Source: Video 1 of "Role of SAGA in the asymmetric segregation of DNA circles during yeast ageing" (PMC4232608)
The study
The authors ask how budding yeast (Saccharomyces cerevisiae) handle DNA circles that lack a centromere, where these circles lie in the nucleus, and whether they affect nuclear organisation. They use a plasmid carrying TetO repeats and a centromere that can be cut out by adding estradiol (ED).

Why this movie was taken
It follows one living cell loaded with many plasmid copies, about 18 h after estradiol was added, with selection for the plasmid. No mutation is named for this cell. Red is TetR-mCherry, which binds the plasmid and also gives a weaker nucleoplasmic background. Green is Nup82-3sfGFP, a nuclear pore protein that outlines the nuclear envelope; overlap looks yellow. Single panel, maximum projection of a Z-stack (methods: 20 planes, 0.4 µm apart), one stack every 5 min for about 1 h; the file has 11 frames and no visible clock. Neighbouring cells are partly in view. Scale bar 2 µm.

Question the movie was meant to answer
Where are the plasmids and the nuclear pores, relative to each other and to the dividing nucleus, over time?

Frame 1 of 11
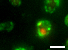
This budding yeast cell is in a stage before nuclear division, with its many excised plasmids gathered into clusters beside a pore-rich part of the envelope. Yeast divide by closed mitosis: the envelope stays intact and the nucleus stretches through the bud neck, while kinetochores tie centromeric DNA to the spindle. A circle stripped of its centromere lacks that tie, and earlier work shows such circles tend to stay in the mother, where selection for the plasmid lets copies build up in the cells that keep them. Nuclear pores sit in the same envelope and must be shared between mother and bud, so the test is whether circles and pores travel together.

Here the nucleus is compact and rounded, about 2 µm across, with no extension towards a bud. TetR-mCherry marks one large cluster, too big and bright to be a single plasmid, and a smaller one at the envelope. Nup82 is uneven: it is dense along the envelope flanking the large cluster and at the small one, and sparser elsewhere. One bright Nup82 focus carries no obvious plasmid, so pores can also cluster without it. Neighbouring nuclei show only diffuse TetR or little at all, so they probably carry few circles. Because this is a projection, overlap alone does not prove contact.

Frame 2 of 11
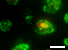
Anaphase has probably begun: a first lobe of envelope seems to have entered the bud, while the plasmids stay in the main nucleus. A Nup82 patch about 0.9 µm wide has appeared 2.6 µm from the nucleus's centre, where frame 1 showed no clear signal, with fainter pore spots around it, some on the side facing the nucleus. In other yeast nuclei, entry of a lobe into the bud marks the start of anaphase (PMC5771669). No bridge or cell outline is visible, so a neighbouring nucleus coming into view is still possible. The main nucleus tapers to a pore-bright tip on the side opposite the patch, which would fit stretching along this axis, and the patch carries no TetR cluster.

TetR-mCherry now marks one elongated mass with a dimmer end on the half of the nucleus facing the patch, instead of a large and a small cluster. The two may have merged, or one may lie over the other in projection. Nup82 covers most of this mass instead of flanking it. The simplest reading is that the nucleus turned and the pore-rich cap is seen face-on, since 5 min is ample for a yeast nucleus to rotate; new pore recruitment is possible, but the frames do not require it. Two Nup82 foci, one beside the plasmids and one at the tip, carry little TetR; either could be the earlier plasmid-free focus.

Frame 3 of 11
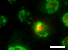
The nucleus is probably in anaphase, filling its lobe in the bud with envelope while the plasmids stay in the mother. The small Nup82 patch of frame 2 is now a rounded outline, roughly 1.5 µm across and 3 µm from the plasmid-bearing nucleus, with pore spots trailing back towards that nucleus, which has become slightly smaller. Growth of one at the expense of the other is what an envelope shared between two lobes would give. No continuous bridge or cell outline is visible, so a neighbouring nucleus moving into view is still possible.

TetR-mCherry shows no cluster in the presumed bud lobe. The plasmids form a compact mass on the bud-facing side of the mother nucleus, so distance alone does not explain their retention. Dense Nup82 caps and overlaps this mass, while the bud lobe has dimmer, spotty pores. This fits circles and a pore-rich cap being held back together, perhaps by a barrier to movement through the neck; a neck too narrow for so large a mass is another possibility.

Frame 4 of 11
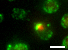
The nucleus is probably still in anaphase, with its two lobes now roughly 4 µm apart centre to centre, up from about 3 µm. The presumed bud lobe has moved away and grown to nearly 2 µm, while the mother lobe has extended the opposite way, as expected if an elongating spindle is pushing them apart. That coordinated movement supports a shared nucleus, though still no bridge is visible.

The plasmids remain in the mother as one compact mass, without a TetR cluster in the bud lobe. Nup82 forms a dense crescent on their bud-facing side, now seen more nearly edge-on, with plasmids on its inner side. This arrangement fits circles docked beneath a pore-rich cap, and the rest of the mother envelope is dimmer and spotty. The bud lobe has many pores too, so pores in general are not held back; only the plasmid-associated patch appears to be. A bright Nup82 focus beside the mother lobe carries no plasmid, and its link to earlier foci is unclear.

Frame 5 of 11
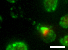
The nucleus now looks like a late-anaphase hourglass, its two lobes about 5 µm apart, up from 4 µm, as expected from continued spindle elongation. A beaded row of Nup82 spots runs between them, probably pores in the narrow envelope bridge through the neck. This is the strongest evidence yet that both lobes belong to one nucleus, and it shows that some pores can occupy the bridge while the plasmid-associated cap does not.

The cap and the plasmids have both moved about 0.8 µm away from the bud with the mother lobe, so they have stayed associated through the stretch. Nup82 forms a dense bar at the base of the bridge, with the elongated TetR-mCherry mass against its inner side; neither the bridge nor the bud lobe carries a TetR cluster. A barrier or a tether could hold them there. The bud lobe's Nup82 is sparser and patchier, perhaps because its envelope lies partly outside the imaged depth, so its pore number cannot be judged here.

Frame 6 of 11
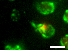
The nucleus has probably reached the end of anaphase: spindle elongation has stopped, and the bridge may be breaking or already cut. The lobes are slightly under 5 µm apart, no longer separating. The beaded row between them has given way to a Nup82-rich rod about 1 µm long, projecting from the mother lobe towards the bud and followed by a gap. The simplest reading is bridge envelope retracting into the mother with its pores, although a thin, pore-poor link could still cross the gap unseen. The bud lobe is now a more compact group of discrete Nup82 spots, which fits a daughter nucleus rounding up.

The plasmids remain on the mother's bud-facing side, with no TetR-mCherry cluster in the rod or the bud lobe. Their dense Nup82 bar now looks broader, spreading along that face and overlapping more of the plasmid mass. Two neighbouring nuclei look brighter in this frame too, so the broadening need not mean more pores; the cap may simply have turned towards us, and relaxation as the envelope reshapes is a guess. If the bridge is cut, this division has left the visible plasmid clusters entirely with the mother.

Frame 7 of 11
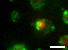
The nucleus has probably completed division. The Nup82 rod is gone, leaving only a faint spot about 0.6 µm from the mother nucleus, and the two nuclei sit about 4 µm apart, slightly closer than before. The simplest reading is that the bridge was cut and the mother took its remnant back in, perhaps adding some pores to the cap, although the rod could have fallen apart or left view. The presumed daughter nucleus now has a dim but more continuous Nup82 outline and still no TetR-mCherry cluster.

In the mother, the plasmids form one rounded mass of nearly 1 µm, with a dense Nup82 crescent along its bud-facing side. The cap is compact again, so its broadening in frame 6 was probably a change of view rather than relaxation. Plasmid-pore association thus appears to outlast the bridge. Elsewhere the mother envelope is sparse, apart from one distant plasmid-free focus, but neighbouring nuclei also dimmed, so this need not mean pore loss.

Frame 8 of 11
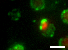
The divided mother nucleus has probably turned by roughly 40°, carrying its plasmids and pore-rich cap together. The cap and the distant plasmid-free focus have swung in the same sense and by about the same angle, assuming it is the same focus. The cap no longer squarely faces the daughter yet still flanks the plasmids, so their association does not depend on facing the bud or on tension from the bridge.

The cap now appears as a large Nup82 arc at one end of the elongated TetR-mCherry mass and a short bar along its side. Pores may have shifted within the cap, or a continuous cap may be seen from a new angle. Apart from the focus, the remaining mother envelope is dim and speckled.

The daughter nucleus has broadened to about 1.6 µm, with separate Nup82 spots and no TetR cluster. The small spot between the nuclei persists, so if it is bridge remnant, not all of it has rejoined the mother nucleus.

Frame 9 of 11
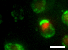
The mother nucleus keeps its plasmids docked under one pore-rich domain after the apparent division. Nup82's separate arc and bar have become a continuous crescent about 1.2 µm long, so frame 8 was probably a tilted view of one cap, although pores could have closed the gap by moving within the envelope. TetR-mCherry lies against the crescent's inner face and tapers into a dimmer tail inside the nucleus, so some plasmids may sit deeper than the cap or reach envelope outside it.

The rest of the mother envelope is now a more continuous but much dimmer ring, and the cap ends abruptly where it meets it. Pores therefore have not evened out over the nucleus, which fits plasmids holding or anchoring them locally, though the frames cannot show which recruits which.

The presumed daughter nucleus is reduced to faint, scattered Nup82 spots without a TetR cluster; bleaching or focus could explain the dimming. The spot between the nuclei has faded or moved, so its fate remains unclear.

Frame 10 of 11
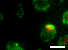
The mother nucleus has probably turned again, by roughly 40°, and its plasmids and pore-rich cap have travelled together. The cap now points further from the presumed daughter, so the association survives another reorientation about 15 to 20 min after the bridge disappeared. This favours a physical link between plasmids and cap over a shared position near the old bud neck.

TetR-mCherry now lies as a band about 1.2 µm long against the envelope, overlapping much of the Nup82 cap, as a tilted cap would show. The inward tail of frame 9 is not seen, but dim signal is cut off in this frame: even the diffuse TetR of neighbouring nuclei has vanished. The band may therefore be no flatter than before, and a few plasmids could still sit deeper. Its ends reach slightly beyond the densest Nup82, so the match is close but not exact.

Elsewhere the mother envelope remains dim and speckled, with no sign of the cap dispersing. The presumed daughter shows only scattered, faint Nup82 spots and no TetR cluster. The spot between the nuclei is not detectable here, though the same loss of dim signal could hide it.

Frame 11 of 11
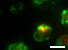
The mother nucleus still holds its plasmids under the pore-rich cap about 20 to 25 min after the bridge disappeared, so the association has lasted to the end of the movie. Plasmids and cap have moved together by about 0.8 µm. The presumed daughter moved a similar distance the same way and the two nuclei stay about 4.7 µm apart, so most of this is probably the mother and daughter cells shifting as a pair.

Nup82 forms a cap about 1.5 µm long, only slightly longer than before, in two dense segments with a dip where TetR-mCherry reaches the envelope. The simplest reading is the same cap seen at another tilt; frame 8's split cap closed again, so this gap need not be lasting. Most TetR overlaps one segment, and a dimmer arm runs under the other. A faint TetR extension again points into the nucleus, as in frame 9, so a few plasmids may sit away from the cap. The remaining envelope is a thin, spotty ring.

The presumed daughter regains a faint Nup82 outline without a TetR cluster. Visible plasmid clusters thus stayed with the mother while both nuclei kept pores. A physical link between plasmids and cap fits best, but whether it causes retention remains untested here.

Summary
Yeast divide their nucleus inside an intact envelope, so DNA and nuclear pores must both be shared through the bud neck. Circles without a centromere lack kinetochore attachment to the spindle. At 0 min this nucleus was compact, with TetR-marked plasmids in one large and one small cluster beside Nup82-dense envelope. At 5 min they formed one mass, and a first envelope lobe without a TetR cluster had probably entered the bud; by 10 min it was a rounded outline. At 15–20 min the lobes moved to about 5 µm apart, with a beaded row of Nup82 between them at 20 min, while plasmids and a dense pore cap stayed on the mother's bud-facing side. At 25 min a Nup82-rich rod projected from the mother lobe, and by 30 min it had gone and the nuclei had drawn slightly together, so the bridge had probably been cut. That is roughly 25 min after lobe entry, close to the 20 min reported for yeast anaphase (PMC5771669). From 35 to 45 min the mother nucleus turned twice, by roughly 40° each time, with its plasmids still under the cap, and they were still there at 50 min. The movie shows association and asymmetric inheritance; a physical link is my inference here, though other work finds circles anchored to pores through the SAGA complex (PMC9020822).

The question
The plasmids lie against a pore-rich part of the envelope throughout, and both remain in the mother lobe. The cap is on the bud-facing side during most of the presumed anaphase (frames 3–6), and is clearest as a crescent over the plasmids in frame 9. The presumed bud lobe has pores but no visible TetR cluster (frames 2–11), so pores in general do pass to the daughter.

The movie answers the question clearly for relative position in this cell, but only partly for division. Cell outlines and spindle are unmarked, dim signal is cut off to a varying degree so single plasmids could be missed, projection can create overlap, and one cell cannot show cause or frequency.

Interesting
1. The two plasmid clusters of frame 1 became one by frames 2–3 and did not visibly separate again. Circles are known to cluster as they accumulate (PMC9020822); they may cohere, or be gathered as their pore patches merge. Confidence is moderate, since projection could hide a gap. Faster 3D imaging of differently tagged circles would test this.

2. Pores apparently entered the bridge (frame 5), then formed a rod on the mother side (frame 6) that vanished, leaving at most a small spot (frames 7–9). The mother may recover bridge pores, making their sharing less equal. Confidence is low to moderate. Photoconverting bridge pores alongside a membrane marker would show where they go.

3. Dense Nup82 also occurs without a visible plasmid cluster: as foci at this nucleus (frames 1 and 4) and as bright arcs on a neighbouring nucleus with only diffuse TetR (frames 6, 7, 9 and 11). Pore clustering may therefore not require circles, although circle-free cells are reported to spread their pores evenly (PMC9020822); the foci could also be defective pores or Nup82 aggregates. Confidence in the pattern is moderate, because that neighbour is only partly in view and could hide a cluster, and in its meaning low. Imaging other nucleoporins, correlative electron microscopy, and plasmid-free controls would help.

